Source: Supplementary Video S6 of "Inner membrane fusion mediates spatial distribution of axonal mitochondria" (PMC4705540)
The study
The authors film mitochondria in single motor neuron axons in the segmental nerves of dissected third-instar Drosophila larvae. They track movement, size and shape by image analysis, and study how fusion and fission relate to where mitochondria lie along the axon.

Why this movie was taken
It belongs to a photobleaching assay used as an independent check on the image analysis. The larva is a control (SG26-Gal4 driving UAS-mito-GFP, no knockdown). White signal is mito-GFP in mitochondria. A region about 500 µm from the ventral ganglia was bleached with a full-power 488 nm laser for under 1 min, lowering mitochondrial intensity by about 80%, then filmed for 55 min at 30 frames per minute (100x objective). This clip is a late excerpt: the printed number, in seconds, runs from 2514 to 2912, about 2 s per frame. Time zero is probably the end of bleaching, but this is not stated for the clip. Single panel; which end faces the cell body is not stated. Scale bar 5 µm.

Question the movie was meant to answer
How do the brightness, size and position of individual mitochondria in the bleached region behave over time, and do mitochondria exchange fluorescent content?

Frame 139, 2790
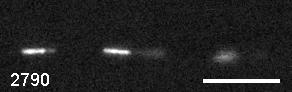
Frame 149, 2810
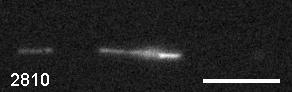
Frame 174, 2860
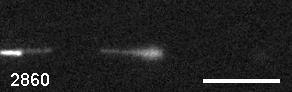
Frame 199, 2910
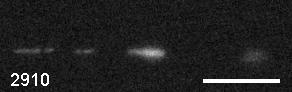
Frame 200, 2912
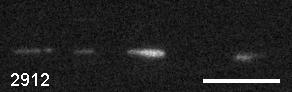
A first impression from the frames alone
The bright donor ends about as faint as a bleached resident, so sharing is very lopsided. Seen: after 2800 the mobile mitochondrion becomes a thin faint segment, and by 2888-2912 the departing piece looks about as dim as the bleached first resident, while the mid-axon resident stays broad and bright with about three quarters of the pair's signal. Established: diffusion equalises GFP concentration, so share follows matrix volume. Inference: either the resident simply has about three times the volume, or matrix itself moved into it and the donor thinned. The second would be volume transfer, not just mixing of contents. The resident is probably slightly out of focus, so its true width is uncertain.

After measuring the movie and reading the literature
Fused mitochondria share contents by unequal size
In one event in a fly nerve, a bright moving mitochondrion joined a dim, larger stationary one and left with only about one seventh of their shared fluorescent protein, mostly as simple mixing into a bigger partner would give, and it also left about a quarter shorter.

One event, in one axon, is the whole basis. A bright moving mitochondrion lies beside a dim stationary one for about 25 s, then from about frame 144 its GFP drains into it with a time constant of 8 s. They part near frame 180. The departing piece carries 14% of the pair's signal; the resident holds 77% while joined and about 86% afterwards. The total is conserved, which argues against bleaching, focus or display scaling as the cause. The observation is confirmed, with one correction: the 'bleached resident' used for comparison had probably been refilled by a fusion near 1940 s (Fig. S5).

What cannot be tested: matrix volume and concentration. Two results oppose pure mixing. The donor left 23% shorter (26.0 to 19.8 px; dimmed control 25.7), and narrower (4.86 px; dimmed unthinned control 5.54). Signal per column did not fall at separation, so focus or compaction could explain the narrowing.

What favours mixing: while still joined the donor dimmed fourfold without narrowing (5.34 px, against 4.2-5.0 expected if its cross-section had fallen in step). The resident's profile kept its shape, and the share left of the future cut (13.8%) matches what departed. Inference: GFP equalised into a resident four to six times larger, then fission released a shortened donor, some of whose end may have stayed. The resident's apparent width rose from 7 to 9 px, mostly before exchange. The published 34% recovery and my 3.3-fold rise leave the resident near 42% of its pre-bleach level and the donor near 24-28% of its start, so either the donor was richer in GFP or it lost volume.

Repeats: none testable for the share (0 of 3 movies). S7 shows abrupt donor dimming, but without separation, with up to a third of signal unaccounted for, and apparently in the same axon.

The paper shows this event in Fig. S6A and apparently Fig. S5, reporting recovery and a 0.37 um2 mover shrinkage. The donor's dimming is visible there; I did not find it quantified. Caution, untested on the authors' segmentation: at a fixed threshold donor area falls from 0.92 to 0.22 um2 while still attached, but half-max area only 0.44 to 0.40. Part of the all-negative size changes in Fig. 1F could therefore be dimming.

Verdict: mostly ordinary mixing by volume (0.75), with a modest real shortening.

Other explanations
1. Bulk matrix flow thinning the donor while joined, as main cause. For: items b, c, e above. Against: fourfold dimming occurred with no measured narrowing against the positive control; for the widest assumed optical width (4.5 px) the margin is small. 0.1.

2. Donor end retained by off-centre scission. For: length loss 23% beyond the dimmed control, cut at x=120-122 inside the old end near x=129. Against: resident's left tail does not visibly extend; lengthwise compaction would also shorten it. Likely as a minor contributor (0.6); main cause 0.05, since dimming preceded scission.

3. Focus change or bleaching. Conserved total and unchanged left resident argue against it for the dimming; focus may explain the narrowing. 0.03.

4. No fusion, or swap with the passing mitochondrion. Dimming starts before it arrives and the pair total returns to about 46k after it leaves. 0.03.

5. Clipping or compression. Conservation argues against it. 0.03.

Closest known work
Nearest opened: PMC4705540 (source). Same event, resident recovery and mover shrinkage reported, donor dimming visible in Figs S5 and S6A. Left as new: signal budget, 14% departing share, and separation of dimming from shortening, for one event.

PMC3368829 (opened in passages): mitoKaede mixing and dilution by fusion in motor neurons; no single-pair share in passages read.

PMC8216566 (opened in passages): model assuming full protein equilibration in transient axonal fusion; no measured unequal pairs in passages read.

PMC3359327 (opened in passages): fusion-then-fission pairs in cultured cells; no GFP share.

PMC3981180 (opened in passages): paGFP fills a matrix compartment by 2 s; different question.

PMC2771091 (kiss-and-run, Liu 2009): not in the open collection, untested; most likely place for prior unequal sharing.

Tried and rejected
Proportional scaling of the resident profile (R2 0.55-0.86, 1-2 px drift): weak. Fixed split at x=131: includes the resident's tail, overstates donor share (22.9%). Absolute volumes from widths: abandoned for defocus and optical limit. Frames 147-162: excluded from totals, another mitochondrion overlaps. My first report used only five post-separation widths; all 15 frames with a simulated control showed a narrowing I had missed. S5 movie: very bright resident hides the junction. Literature searches found no single-pair GFP share by volume; open titles and abstracts only.

